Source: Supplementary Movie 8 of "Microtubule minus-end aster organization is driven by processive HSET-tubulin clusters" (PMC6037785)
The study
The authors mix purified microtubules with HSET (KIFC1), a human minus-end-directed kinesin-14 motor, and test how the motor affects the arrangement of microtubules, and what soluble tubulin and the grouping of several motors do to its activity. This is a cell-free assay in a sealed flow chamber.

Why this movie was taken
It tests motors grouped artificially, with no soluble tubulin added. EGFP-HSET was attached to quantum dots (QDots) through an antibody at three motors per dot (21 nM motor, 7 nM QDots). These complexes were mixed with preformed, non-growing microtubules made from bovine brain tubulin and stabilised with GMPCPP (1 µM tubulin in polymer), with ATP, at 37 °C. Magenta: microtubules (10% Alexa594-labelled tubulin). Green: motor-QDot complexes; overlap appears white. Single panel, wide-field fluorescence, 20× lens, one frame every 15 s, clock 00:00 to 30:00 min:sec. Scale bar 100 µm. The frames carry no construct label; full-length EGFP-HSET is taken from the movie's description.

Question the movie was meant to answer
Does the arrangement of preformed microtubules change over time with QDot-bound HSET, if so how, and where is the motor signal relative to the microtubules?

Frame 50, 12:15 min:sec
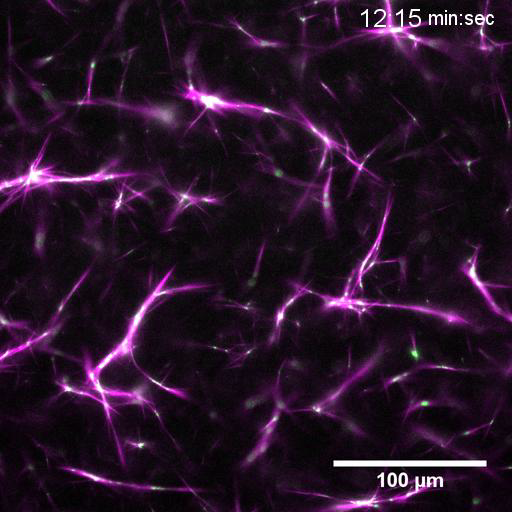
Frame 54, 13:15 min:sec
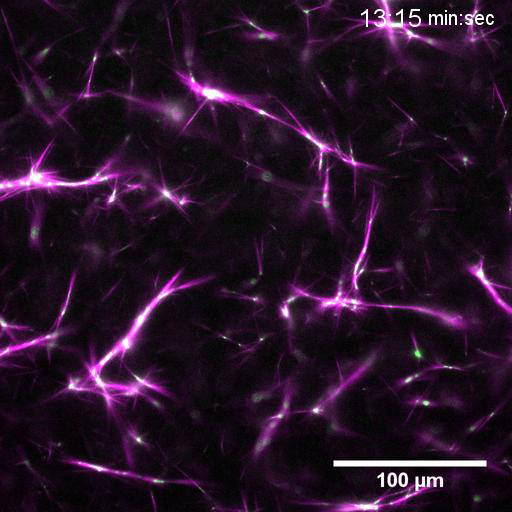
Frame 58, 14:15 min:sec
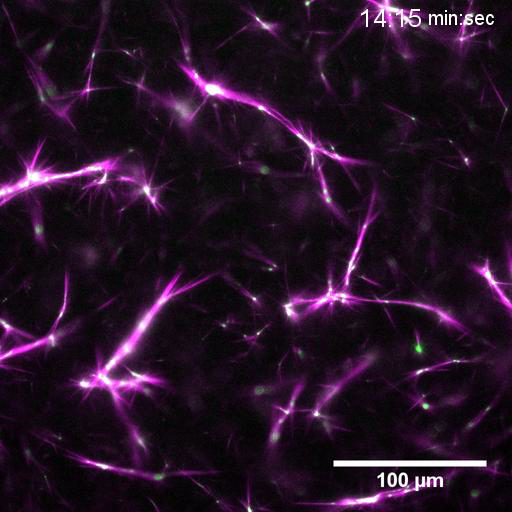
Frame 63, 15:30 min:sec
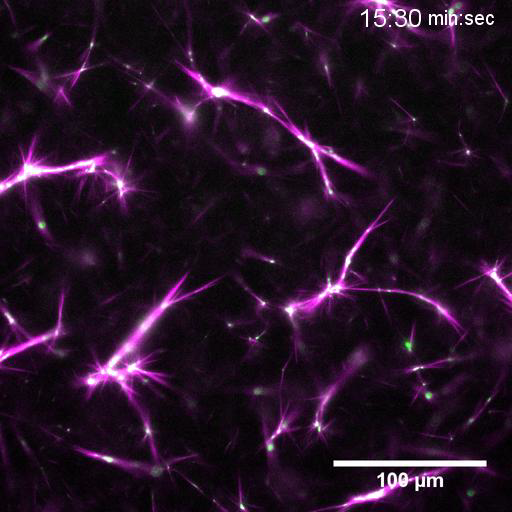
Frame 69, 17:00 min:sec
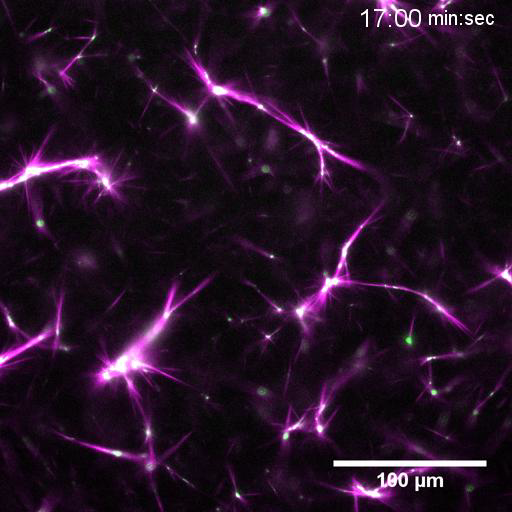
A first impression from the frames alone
Links seem to fail in motor-poor stretches, so motor gathering may cut the network it built. Seen: three links thin and part (about 12:00, 18:15-19:15, 22:30-24:15). In the latter two, the failing stretch is thin and shows little motor signal, while motor patches lie at the cores or beside them. Known: HSET is both walker and crosslinker. Inference: complexes that walk into minus-end cores could strip crosslinks from the links, which then slide apart under the pull of both cores. Contraction would limit itself, and motor redistribution rather than force alone would set when the network fragments and how far apart clusters end up. I know of no direct test in this system. Weak points: few links, wide-field blur, and a focus shift near 18:30.

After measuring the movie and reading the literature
Two microtubule links part as cores separate
As a motor-driven microtubule network gathers into star-shaped clusters, two of three named bridges part while the cores they join move apart, but whether a shortage of motor on the bridges causes this is untested and the ratio evidence is split, one bridge each way.

Microtubules mixed with clustered HSET first join into long bundles and then separate into motor-rich foci with microtubule arms. The first reader proposed that the motors undo the network themselves: by walking into the foci they strip crosslinks from the bridges, which then slip apart.

The tests this needs most came out split or could not be run. No bridge under equal stretch survived for comparison, and the movie cannot show tension, polarity or crosslinks. The ratio test came out one to one.

The partings are real in two of three places. The right-hand cable thins over frames 70-75 and is gone by 76-78. The bridge from the upper-left knot to the right focus parts near frames 94-98 and its arm swings free. The third case was misread: the short bundle is pulled into the right-hand hub and joins it.

Does motor leave first? On the right-hand cable green/red goes only from 0.38 to 0.32 while tubulin falls by more than half. On the other bridge it halves, 0.34 to 0.15, before thinning, which favours the first reader. But motor signal there shows no net loss; tubulin more than doubles as side bundles join. So motor leaving ahead of tubulin was seen in neither. An equally motor-poor bridge (0.13-0.18) lasts to the end, with its ends coming closer.

In both parting bridges the cores move apart before the break, 90 to 124 and 46 to 105 pixels. I therefore favour weak overlaps being pulled apart, at about 55%. Stretch alone does not fit: one cable lost tubulin earlier at constant distance, and the other bridge gained tubulin as separation began, then dimmed abruptly around hazy frames. A focus change at frames 75-76 adds doubt about timing.

Motor-poor arms are expected, since the source paper argues that HSET collects at minus ends and later HSET work finds signal limited to the pole-proximal lattice.

The paper shows bundles becoming separate asters in Fig. 5e and plots only whole-field contrast in Supplementary Fig. 5b; no analysis of bridges was found. Self-tearing of contracting microtubule networks is in print for an end-collecting kinesin and frog extract. What remains is a small new instance, two bridges in one field, with the proposed motor-depletion cause not supported but not excluded.

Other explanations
Rival 1, motor gathering cuts the link (first reader). For: the ratio on link 3 halves before it thins; both failing stretches are motor-poor; field-wide green/red also falls. Against: no net loss of motor signal per length on link 3 during that fall, since tubulin is added; link 2 shows little ratio fall; motor visibly leaving ahead of tubulin was seen in 0 of 2 links; an equally poor bridge survives, though it is not under extension. About 20%.
Rival 2, focus. For: focus change at frames 75-76 and hazy link 3 at frames 80-88, close to its abrupt dimming. Against: link 2 thins before it; the link 3 arm re-sharpens and swings free. About 10% for the timing of thinning, much lower for the partings themselves.
Rival 3, bundle exchange: side bundles join or leave the traced path, so ratio and brightness report which bundles are present and not motor walking. For: link 3 tubulin more than doubles over frames 45-72, and separate strands are visible. Against: does not by itself explain parting. About 13%.
Rival 4, bleaching or display contrast. Against: cores and free arms stay bright as the gap goes to background. About 2%.

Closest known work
Nearest: PMC9835929 (opened, passages), purified tip-accumulating kinesin-4: 'active stresses rupture the network, creating finite-sized structures', with self-tearing linked to splay and density gradients. Same: a purified motor that collects at ends tears its own network. Differs: kinesin-4, plus a much denser sample.
PMC4764591 (opened, passages): stabilised microtubule networks in Xenopus extract; 'tears can develop in the microtubule network, causing the network to break'. Differs: extract, dynein proposed, millimetre scale.
PMC9388136 (opened, passages): HSET contracts networks into separated asters, its signal 'limited to the pole-proximal microtubule lattice'. Explains motor-poor arms; no rupture in the passages read.
PMC10014072 (opened, passages): Ncd and other motors; networks linking asters pull them together. No breakage in the passages read.
PMC7082124 (opened, passages): theory that motor and crosslink localisation switches bundles between contraction and extension.
PMC6198040 (listed only).
Left as new: two links parting in a QDot-HSET network of stabilised microtubules, with link-level motor/tubulin ratios.

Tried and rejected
Ratio fall before thinning: kymographs, binned series, three widths and backgrounds. Result 1 of 2, against my first view that both were flat; that view came from starting link 3 at frame 70. The 50th-percentile background setting is noisy on link 3 (0.33 to 0.12, with values of 0.07-0.14 between).
Measurement can see change: it resolves the moving patch on link 2 and the fall in Movie 6.
Movie 6 link: persists with cores static at 98-104 px while tubulin falls 757 to 255 and green/red 0.11 to 0.05. It is a counterexample to rupture but its joint fall fits either view; display and chemistry differ.
Hub to lower-left knot, frames 62-79: survives at 0.35-0.45, distance 47 to 37 px; richer in motor, which is what Rival 1 predicts, and not under extension.
Could not be run: survivors under equal extension (none found), raw data, z-stacks, perturbations. Link 1 rejected as a failure. Ratios after each break were not used, since the path crosses background.

